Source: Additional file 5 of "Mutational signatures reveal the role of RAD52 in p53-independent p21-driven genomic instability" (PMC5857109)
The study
The authors use human cells lacking working p53, in which the cell-cycle inhibitor p21 can be switched on with doxycycline (Tet-ON), and ask how long-lasting p21 expression affects DNA repair. They use cancerous Saos2 cells and non-cancerous cells from a Li-Fraumeni syndrome patient.

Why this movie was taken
It is one of four films following Polκ, a polymerase used in translesion DNA synthesis, in Saos2 and Li-Fraumeni cells with p21 off or on. This one is the Li-Fraumeni line with p21 on (induced for 96 h). The grey signal is fluorescent Polκ from a transfected vector (GFP-Polκ). A pulsed 355 nm UVA laser damages DNA along an 8 µm line inside the nucleus. Single panel, live widefield imaging, 63× water lens. The printed clock runs from 0 to 1047 s over 350 frames, about 3 s apart. Whether the first frame precedes the laser pulses is not stated. A scale bar is drawn but its length is not given.

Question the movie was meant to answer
Does the distribution of Polκ in the nucleus change after laser damage in a p21-induced cell, and if so where, when and by how much?

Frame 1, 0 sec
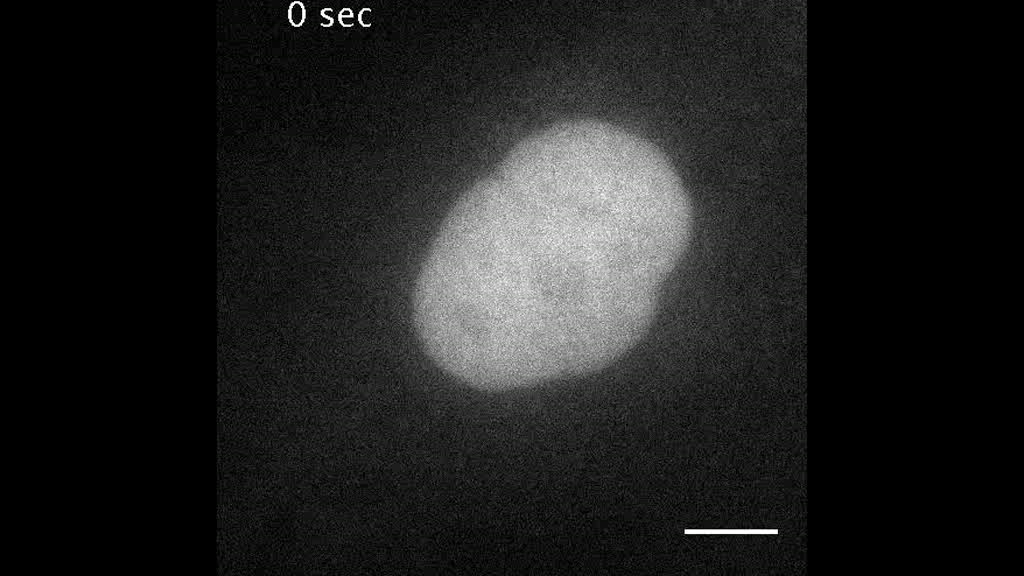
Polκ is spread through the whole nucleus of this Li-Fraumeni cell, free or only briefly bound, with no visible gathering at any damage line. GFP-Polκ fills the nucleoplasm almost evenly and is scarce in the cytoplasm, as expected for a polymerase imported into the nucleus. A few weakly dimmer patches, one near the centre, are probably nucleoli that partly exclude it. I see no replication-type foci, though widefield blur and noise could hide small ones. The shallow notches make the nucleus slightly lobed; one frame cannot tie that to p21.

From other work, Polκ is a Y-family polymerase that copies past damaged bases and also fills some excision-repair gaps. It docks on the sliding clamp PCNA, more strongly once PCNA is ubiquitinated. p21 binds PCNA with high affinity, so it could block Polκ; but p21 that persists without p53 can also cause replication stress, which might increase demand for such polymerases. Neither p21 nor PCNA is labelled here.

The UVA laser should make breaks and damaged bases along 8 µm of chromatin. If binding sites form there, diffusing Polκ should be trapped as a stripe, slightly depleting the rest. The even pattern fits a nucleus before irradiation, or just after it but before detectable recruitment.

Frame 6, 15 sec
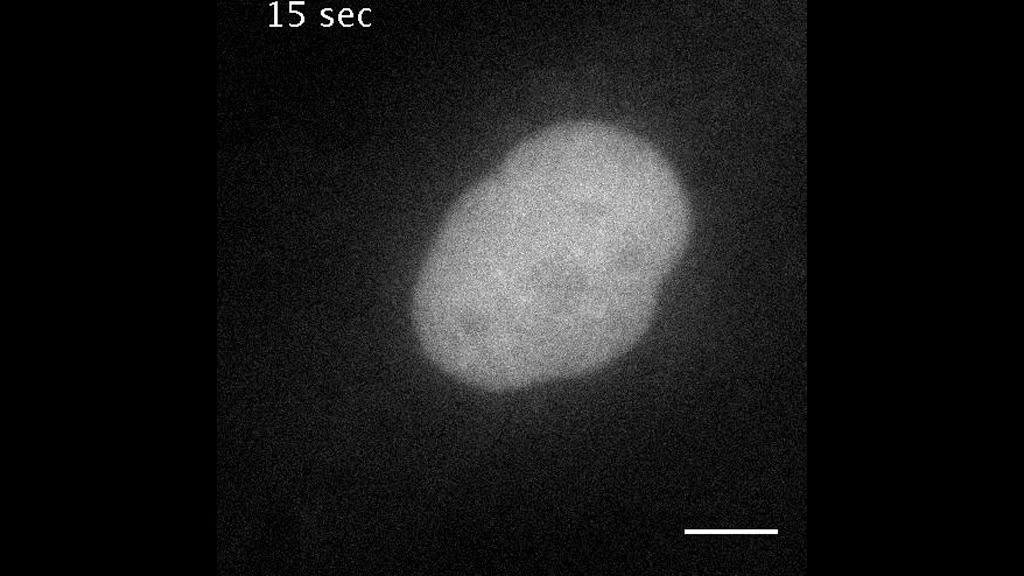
Polκ has not gathered convincingly at any damage line in these first 15 s. GFP-Polκ still fills the nucleoplasm, and the nucleus keeps its place and lobed outline. A faint brightening beside the central dim patch from about 9 s is close to the frame-to-frame grain, so it is at most a hint of early binding.

The dim patches stay in the same places, which supports fixed compartments such as nucleoli that partly exclude Polκ. The whole nucleus is slightly dimmer, most simply from GFP bleaching, since no region gains a matching amount.

A free nuclear protein of this size usually crosses several micrometres within seconds, so diffusion alone probably would not delay a stripe this long. If the laser has already fired, too few sites able to hold Polκ may exist yet, perhaps because PCNA must first be loaded or because p21 occupies it. If it has not fired, this is simply the baseline. These frames cannot separate the two.

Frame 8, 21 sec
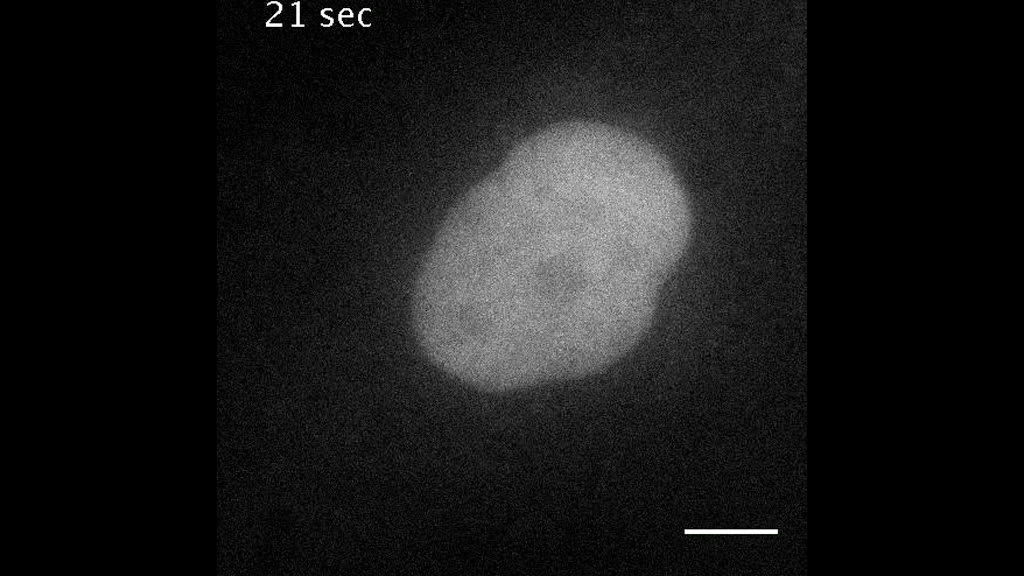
The laser has now almost certainly fired, between 15 and 18 s, and unbleached Polκ flows back into most of the struck line within about 3 s. At 18 s GFP-Polκ shows a dark, blurred band running from the central dim patch toward the one near the nucleus's far end, up to about 40% below its earlier level relative to the whole nucleus; by 21 s the band is only about 5–9% short. The likeliest cause is the pulse bleaching GFP, not Polκ leaving the chromatin. The whole nucleus stays dimmer by roughly a seventh, as expected when bleached and intact molecules mix.

This acts as an accidental photobleaching test: most Polκ is mobile, free or only briefly bound. The central patch looks slightly darker than before, perhaps from slower exchange in a nucleolus or residual bleaching.

No bright stripe stands clear of the noise, so damage-induced binding is not yet established, although incomplete refilling could hide a little. The frames up to 15 s were therefore probably baseline, and the faint brightening noted from 9 s was not recruitment to this damage.

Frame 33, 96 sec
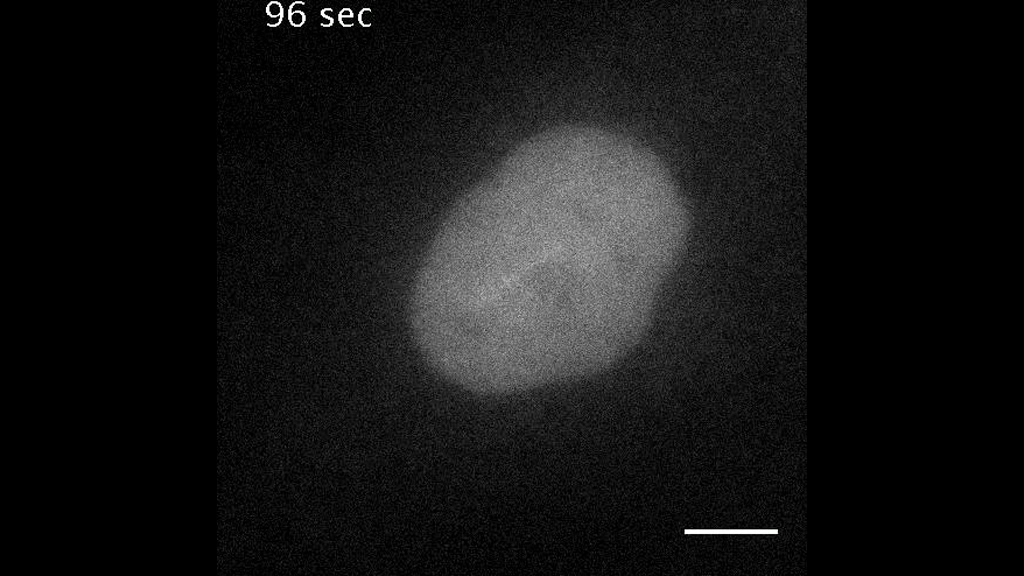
Polκ now collects at the damaged line, weakly, with most of this first rise within about 15 s of the pulse. Averaged along the line, GFP-Polκ is already higher there than beside it by 24 s, some 6–9 s after the pulse and while the bleached zone is still refilling. It reaches about 7% above its flanks by 33 s, when a faint stripe can first be seen, and only about 8–9% by 96 s. The stripe skirts the central dim patch and continues toward the far end of the nucleus, roughly along the earlier bleached band. It looks patchy, and the nucleoplasm dims around it, probably mostly from bleaching.

The first arrivals overlap with the return of intact GFP to the bleached zone, so diffusion and bleached molecules probably hide the true onset; a long delay before binding is not shown. Refilling is over by about 30 s, however, so the slow rise after that more likely reflects sites that appear gradually or bind Polκ weakly, perhaps as repair opens gaps and PCNA is loaded. Most Polκ remains spread through the nucleus, so few molecules are held at any moment. If p21 is high in this cell, it does not abolish recruitment; whether it weakens it requires the p21-off film.

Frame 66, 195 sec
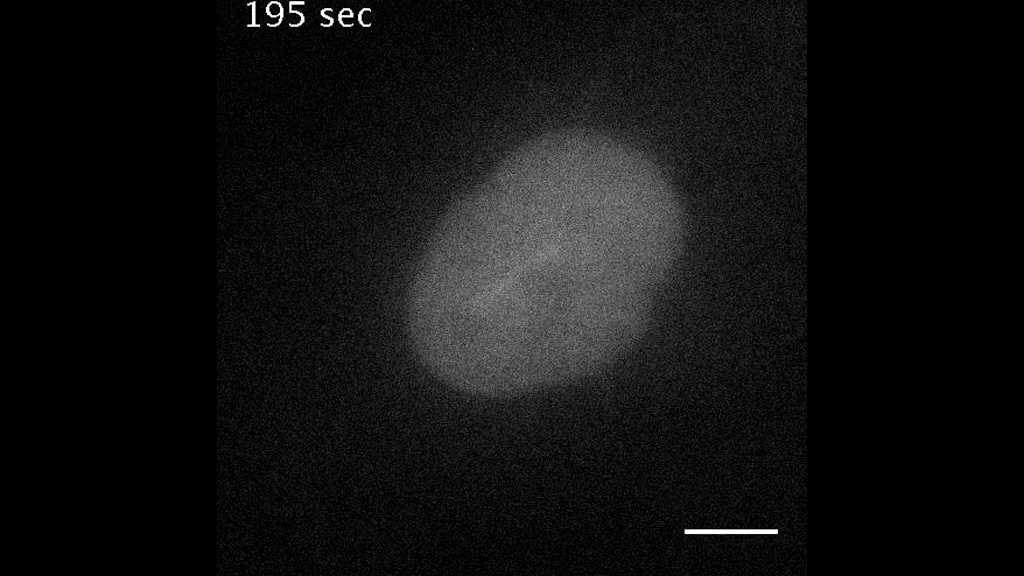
Polκ stays engaged at the damaged chromatin about three minutes after the pulse, still as a small fraction of the nuclear pool. The GFP-Polκ stripe keeps its position beside the central dim patch and by 195 s reads as a narrower, more continuous line. Its brightest spots change from frame to frame, so the patchiness I noted at 96 s was probably mostly noise.

The extra GFP-Polκ in the stripe stays about constant while the nucleoplasm loses roughly a quarter of its signal, so the stripe edges up from about 8–9% to 10–11% above its flanks. The nuclear edge softens slightly over the same period, which should lower this figure, so a slow net gain is more likely than a fixed occupancy; there is no burst of new binding. Bleaching across the whole field probably explains the loss from the pool, and cannot reveal how fast bound Polκ exchanges.

A stripe that persists in a mobile pool needs binding sites that last or are renewed. In other cells, ubiquitinated PCNA (PMC6695781) and the repair scaffold XRCC1 help bring Polκ to excision-repair gaps; either could act here. In other cells, stabilized p21 that can bind PCNA also prevents Polκ from gathering in foci after UV (PMC3737556), so p21 competing for PCNA could keep occupancy low here, but that remains a guess.

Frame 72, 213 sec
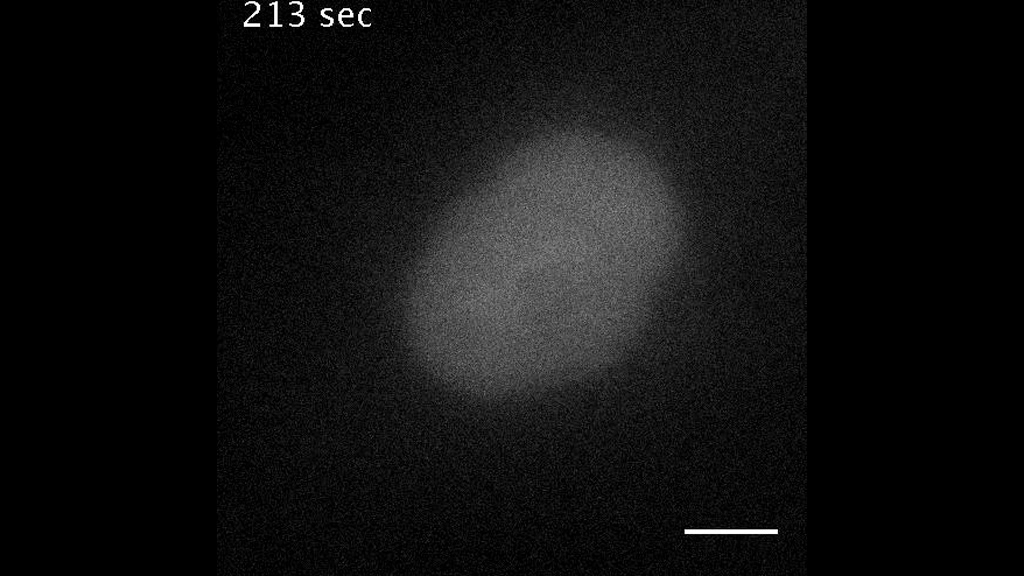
Polκ probably remains bound along the damaged chromatin, and its apparent loss at 213 s should not be read as release. The GFP-Polκ stripe stays in place beside the central dim patch through 207 s, looks softer at 210 s, and is almost gone at 213 s. The nuclear rim and the central patch blur in that same frame, so the nucleus has most likely slipped out of focus, which would spread a thin, weak stripe into the surrounding pool.

Real dissociation cannot be excluded from one blurred frame: mobile Polκ could leave within seconds if its binding sites vanished together. Repair along a whole line is unlikely to finish so abruptly, though, and unbinding would not soften the nuclear edge. A stripe that returns when the rim sharpens would support continued binding; a sharp nucleus without one would support release.

Until the softening, the stripe showed no clear gain or loss, consistent with Polκ exchanging at a roughly steady, low occupancy.

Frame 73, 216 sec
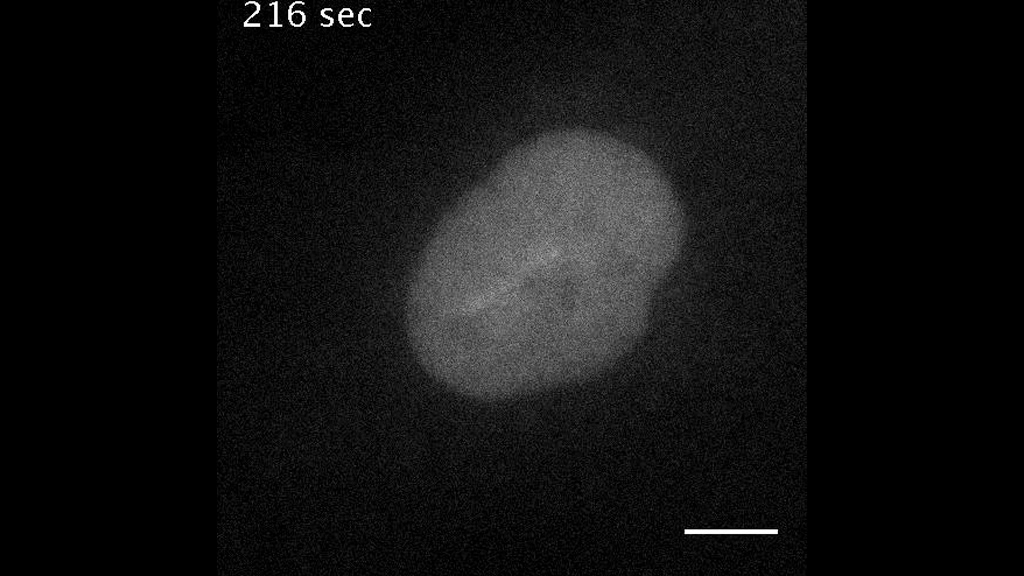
Polκ has stayed bound along the damaged chromatin, so the loss at 213 s was defocus, not release. At 216 s the GFP-Polκ stripe is back on the same line beside the central dim patch, in the same frame in which the nuclear rim and the dim patches sharpen. That is the outcome I said would support continued binding. The kinetics agree: the stripe regains more in 3 s than it had gathered over the preceding three minutes, so fresh recruitment is an unlikely explanation.

The stripe now stands out clearly, about 15% above its flanks against 11% before the slip, but the nuclear rim is also sharper than before it. This gain therefore cannot be read as new Polκ arriving, and earlier frames understated the enrichment. Its two ends look brighter than the middle, which could reflect uneven damage or chromatin near the probable nucleolus, or just noise.

Most Polκ still fills the nucleoplasm, so the bound fraction remains small some 200 s after the pulse.

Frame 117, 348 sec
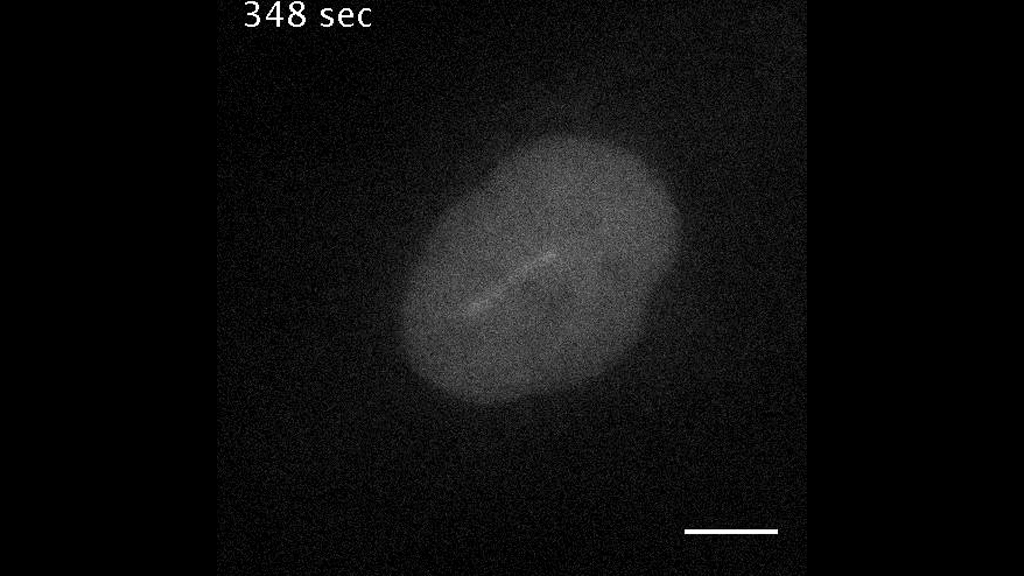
Polκ occupancy at the damaged chromatin changes little from 216 s to 348 s, more than five minutes after the pulse. The GFP-Polκ stripe is much clearer than before the slip at 213 s, but most of that gain came with the refocusing. Since then it has stayed about 18–19% above its flanks, and no step at 303 s or 348 s exceeds the frame-to-frame flicker. Stripe and nucleoplasm dim nearly together, the stripe perhaps slightly less, so net binding over these two minutes is small if present. Widefield bleaching should hit bound and free GFP about equally and probably causes most of the shared loss.

The stripe's ends are brighter when many frames are taken together, making noise a less likely explanation than at 216 s; the weaker middle borders the probable nucleolus. The line neither widens nor lengthens, so binding stays confined to the struck chromatin. Near-balanced arrival and departure at PCNA-linked or other repair sites would fit, though none is labelled. Most Polκ remains unbound or only briefly bound.

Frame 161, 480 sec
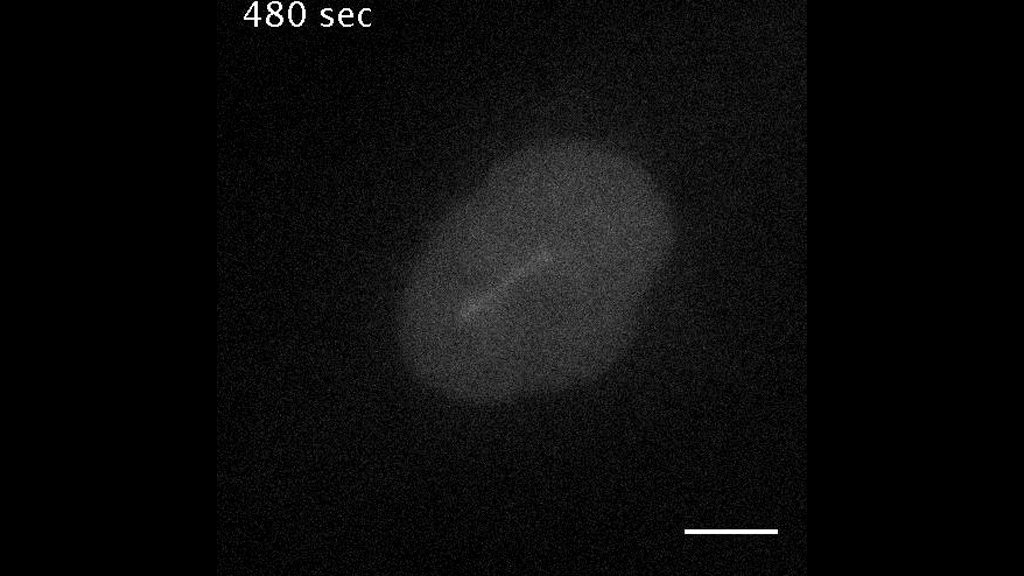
Polκ is now clearly accumulating at the damaged chromatin, up to nearly eight minutes after the pulse. From 348 to 480 s the GFP-Polκ stripe rises from about 19% to 26% above its flanks. Its extra signal is held or slightly increased while the nucleoplasm loses about a quarter. Better focus does not explain this, because the nuclear rim becomes slightly softer and the stripe no narrower. Bleaching should take bound and free GFP alike, so a stripe that resists the shared loss most simply means that arrivals exceed departures.

The stripe shifts slightly with the nucleus by 480 s, as expected if Polκ is held on chromatin. It remains narrow, and its brighter ends recur, favouring uneven binding along the line over noise.

Continued loading this late suggests that repair sites able to hold Polκ are still forming, or that Polκ is kept longer at those already there. p21 has not prevented this in the cell shown, if it is induced here, but its effect on the amount bound remains untested.

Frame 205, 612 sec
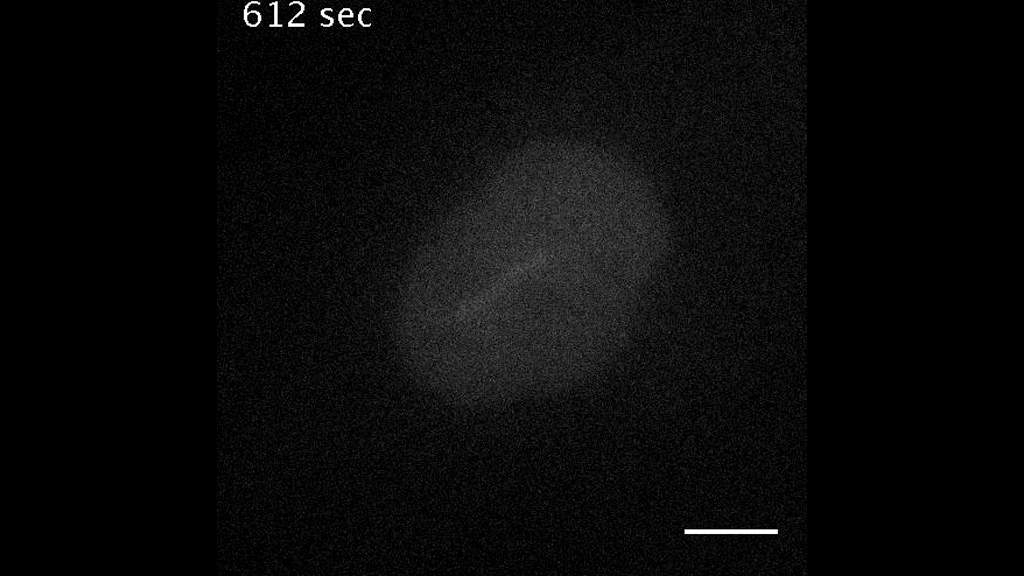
Polκ remains bound along the damaged chromatin about ten minutes after the pulse, and its share at the line rises little if at all over this interval. The GFP-Polκ stripe is present in every frame to 612 s, keeping its length and its place beside the central dim patch and making only small shifts together with the nucleus. It stays about 26–27% above its flanks while stripe and nucleoplasm fade, as expected if bleaching drains a shared pool of bound and free molecules. The nuclear rim softens steadily toward 612 s, which should lower the stripe's contrast, so continued slow accumulation could be hidden here. The fainter, more diffuse look at 612 s does not show release.

The bright ends are clear at 480 s and partly at 525 s, but the line is nearly even by 612 s, so the case for uneven binding is weaker than I suggested.

Because free Polκ moves within seconds, this persistence probably reflects repair sites that outlast individual binding events, though slow exchange of tightly held molecules would look the same here.

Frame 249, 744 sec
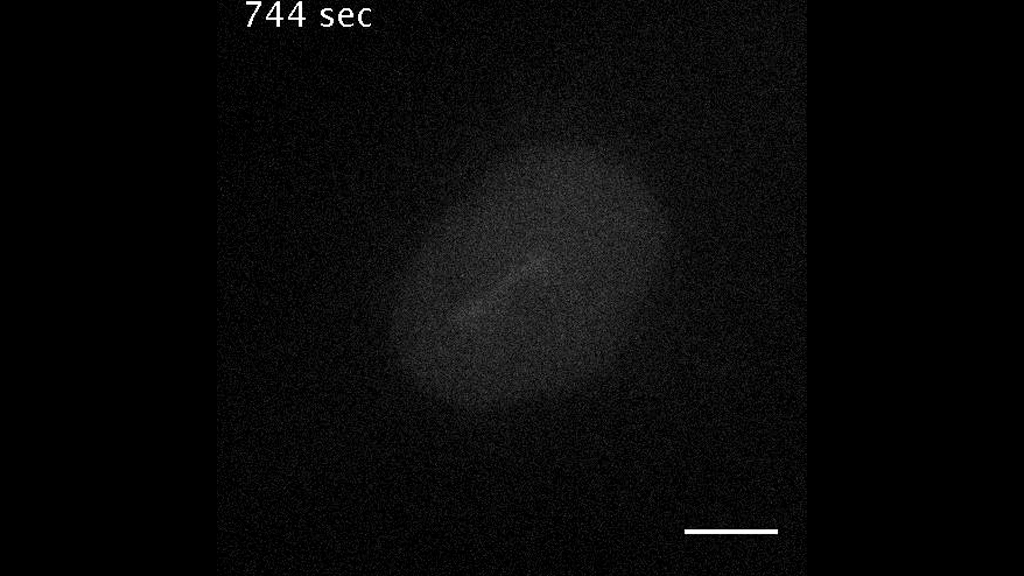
Polκ remains bound along the damaged chromatin about twelve minutes after the pulse, and its share at the line is probably larger than at 480 s. The GFP-Polκ stripe is weak at 633 s while the rim is soft, then becomes sharp and narrow at 654–657 s as the rim sharpens. It then stands nearly 40% above its flanks, against 26% at 480 s when the rim was about equally sharp, so focus alone is unlikely to explain the difference. The gain had probably been building up during the preceding softer frames. The contrast drifts down toward 744 s as the rim softens again, and the return at 657 s confirms that the faint stripe at 612 s was not lasting release.

In the sharpest frame the stripe is nearly even along its length, which further weakens my suggestion of stronger binding at the ends. It has neither lengthened nor clearly broadened, so the binding sites still appear confined to the struck chromatin. The nucleoplasm keeps dimming gradually, probably from bleaching. Some repair intermediates probably still hold Polκ, but these frames cannot identify them.

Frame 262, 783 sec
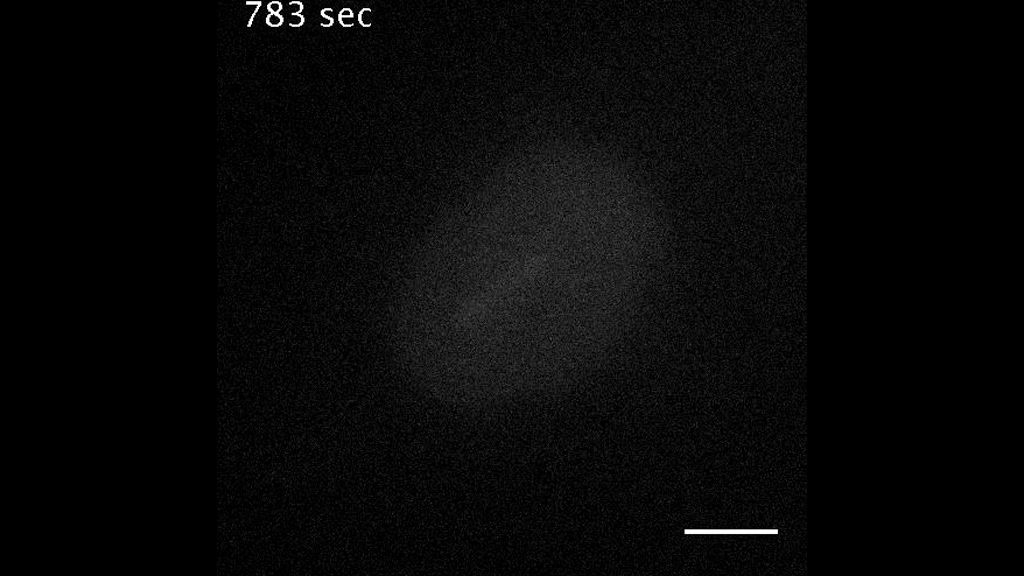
Polκ most likely remains bound along the damaged chromatin, and the sudden fading at 783 s should not be read as release. The GFP-Polκ stripe persists on the same line through 780 s, then within 3 s becomes a faint, broad smear while the nuclear edge blurs and the nucleus looks dimmer overall. That joint change matches the defocus at 213 s, after which the stripe returned. Dissociation cannot be excluded from this frame alone, but release from the stripe would not blur the nuclear edge. A stripe that reappears once the edge sharpens would settle it.

Before the slip, the stripe stays about 30% above its flanks with no clear trend, in a rim already fairly soft. At about 200 s and 580 s, with the rim equally soft, it stood about 11% and 27% above them, so Polκ's share at the line has grown since then. The brighter part of the stripe shifts from the end nearer the nuclear centre at 750 s to the opposite end at 771 s and back by 777 s. Such switching fits noise or slight focal tilt better than stable differences in binding along the line.

